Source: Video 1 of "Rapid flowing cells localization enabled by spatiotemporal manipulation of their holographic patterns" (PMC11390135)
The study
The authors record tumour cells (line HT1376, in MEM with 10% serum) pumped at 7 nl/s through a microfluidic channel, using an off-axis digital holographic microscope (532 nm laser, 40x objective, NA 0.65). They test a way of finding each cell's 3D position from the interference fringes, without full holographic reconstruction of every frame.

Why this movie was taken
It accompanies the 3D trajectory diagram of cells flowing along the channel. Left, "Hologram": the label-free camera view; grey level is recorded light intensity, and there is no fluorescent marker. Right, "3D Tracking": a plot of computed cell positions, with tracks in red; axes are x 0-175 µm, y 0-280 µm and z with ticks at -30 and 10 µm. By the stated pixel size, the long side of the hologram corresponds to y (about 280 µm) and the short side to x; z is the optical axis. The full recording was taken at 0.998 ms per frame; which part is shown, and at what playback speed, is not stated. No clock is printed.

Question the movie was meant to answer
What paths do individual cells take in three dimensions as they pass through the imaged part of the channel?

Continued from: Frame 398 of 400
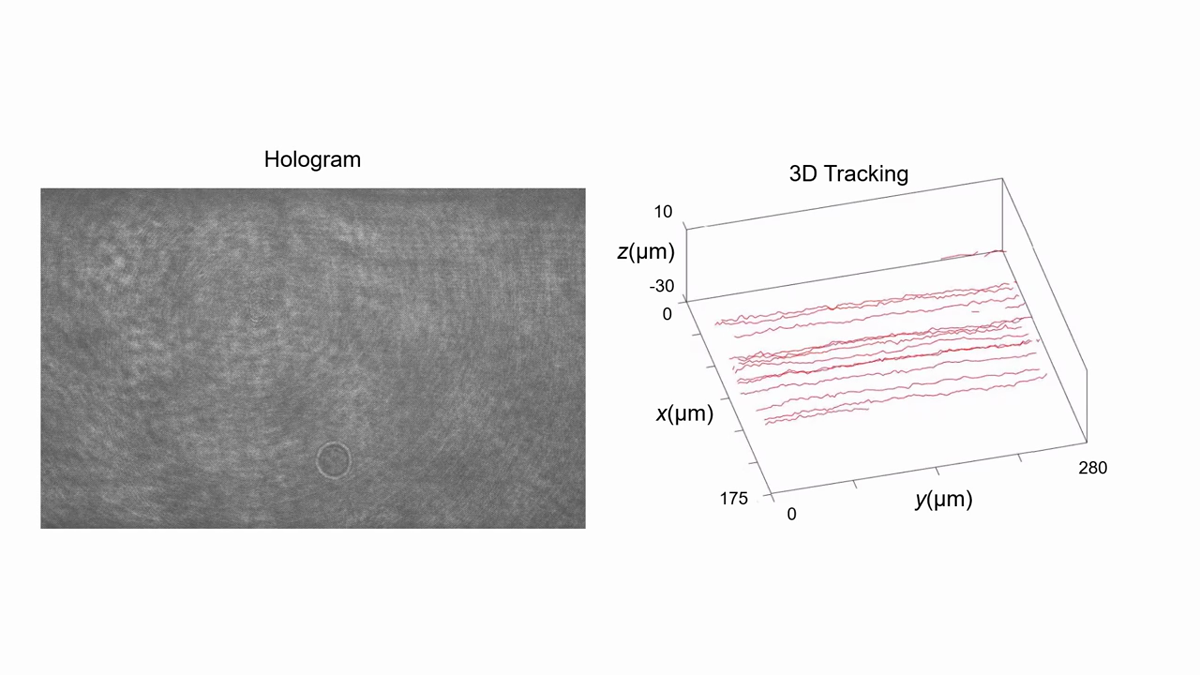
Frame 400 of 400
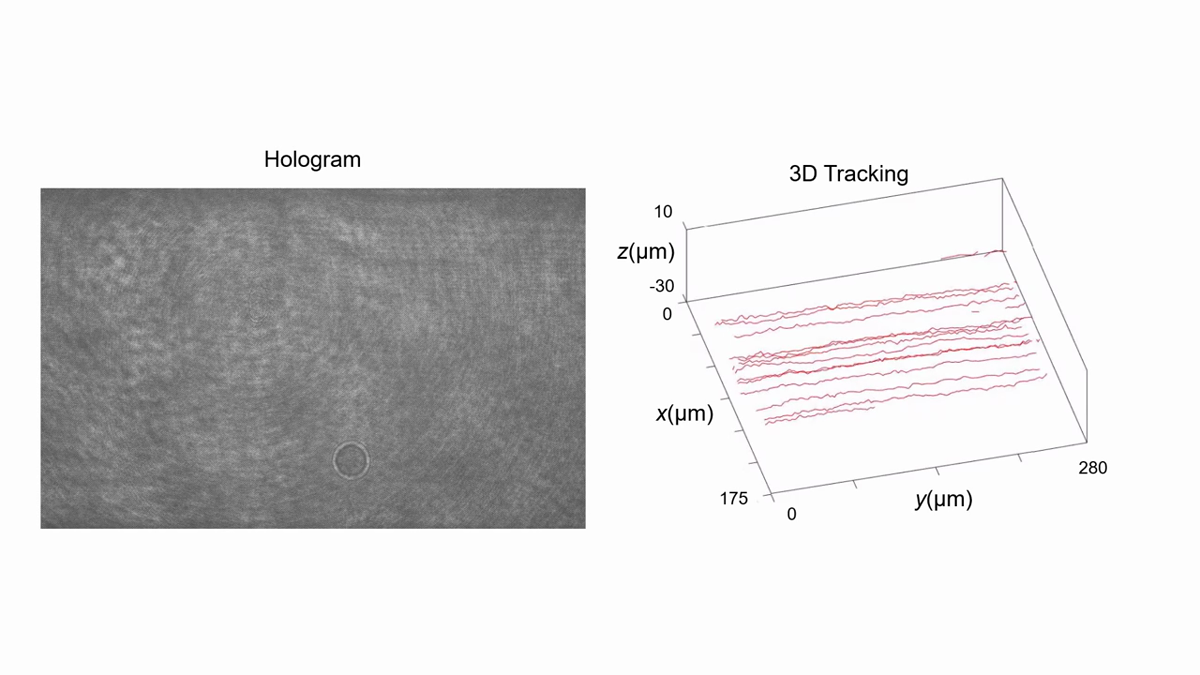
The last HT1376 cell keeps its lane near the wall: it advances about 9 µm over these two movie frames, still near 4.5 µm per frame, with no measurable drift in x. Its outline stays round and about 18 µm wide, so the flow produces no visible stretching. Bright texture inside it changes slightly. Its pattern has been recurring about every 125 µm of travel, so it should have turned by roughly 25 degrees here, enough to explain this, although background interference could add to it.

Such steady motion fits passive carriage in laminar flow, where drag lets a cell this small adjust almost at once; near a wall it is expected to lag the undisturbed fluid somewhat and to roll. Since playback timing is unknown, I cannot turn this into a true velocity.

The movie ends with the cell in mid-channel and its track unfinished, so its full path remains unseen. Together, the tracks show that cells largely keep their own lanes across this short stretch, at depths that follow their size; excursions of 1-3 µm in z along a track cannot be told from localisation error.

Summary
HT1376 cells, detached from their usual epithelial setting, ride passively through the channel, rolling as they go, probably along one wall. Without a label, their protein-rich cytoplasm and organelles reveal them by delaying and scattering light. No clock is shown, so times are movie frames. Stable, mostly round outlines fit a contractile cortex that resists visible shear deformation.

The movie joins separate stretches: cells vanish before reaching the edge at about frames 35, 83, 175, 211, 282, 314 and 368, and others appear. Two cells occupy the view at frame 1, and flow carries them toward higher y. A second pair, a third-stream cell, an oval cell, a vacuole-rich cell, two cells of unequal speed, a tumbling oval cell, a trio with a touching pair, and a last small cell follow. Most advance 4.5-7.5 µm per frame. The second oval cell doubles its speed at frame 299 without changing its travel per tumble, so flow or playback changed rather than its depth. Blurred small bodies overtake the cells at about 28-35 µm per frame, showing that much faster fluid lies at other depths.

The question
Cells follow nearly straight, parallel paths along y, in separate x lanes. All drift 2-4 µm toward higher x, so a slight channel tilt is likelier than migration.

Depth can be estimated by combining each cell's x in the hologram with the oblique plot. Centres lie at about z -9 to -16 µm, and larger cells lie higher. Subtracting each radius puts every lower surface near z -24 µm, within about 1-2 µm. The simplest reading is that all the sharp cells ride along the same wall, probably the floor after sinking, so size largely sets their depth. A blurred body near z +8 to +10 µm moved at about twice the speed of a cell in the same frames (177-181), which supports layered flow in depth. Two cells sharing the view before frame 248 differ in speed about as their sizes do; the mixed-size pair at frames 36-79 moves at matched speeds, so size is not the only factor.

Excursions of 1-3 µm within a track probably include localisation error. The wall itself is not seen, and the last track is unfinished. True velocities cannot be calculated, but one recorded frame per movie frame would make 7 nl/s far too little flow for a channel this wide, so the movie probably skips frames.

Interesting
1. Cells roll about once per 6-8 diameters of travel. A rim knob goes full circle (frames 42-78), a bright inclusion does the same (178-198), and interior patterns recur in most other cells. Near-wall shear explains this, as for cells near the floor of other flow chambers (PMC4968475). Confidence in rotation is high, in the wall position moderate to high. Density-matched medium, an inverted channel and side-view imaging would test whether sinking puts them there.

2. Two touching cells keep 19-20 µm between centres through frames 324-368. They could be weakly adhering or recent daughters, but matched speeds and projection remain possible. Confidence in adhesion is low. HT1376 has been used to study cadherin-dependent contacts (PMC4107965); E-cadherin labelling, calcium chelation and side views could test it.

3. Two cells are oval. One stays broad across the flow (127-175); the other's long axis swings between opposite tilts (283-314), which steady shear stretching would not give. Intrinsic asymmetry, perhaps from cell-cycle stage or an unresolved doublet, is likely. Confidence is moderate to high. Nuclear and membrane dyes at several flow rates would identify the cause; lipid and membrane dyes could identify the inclusion and the knob.

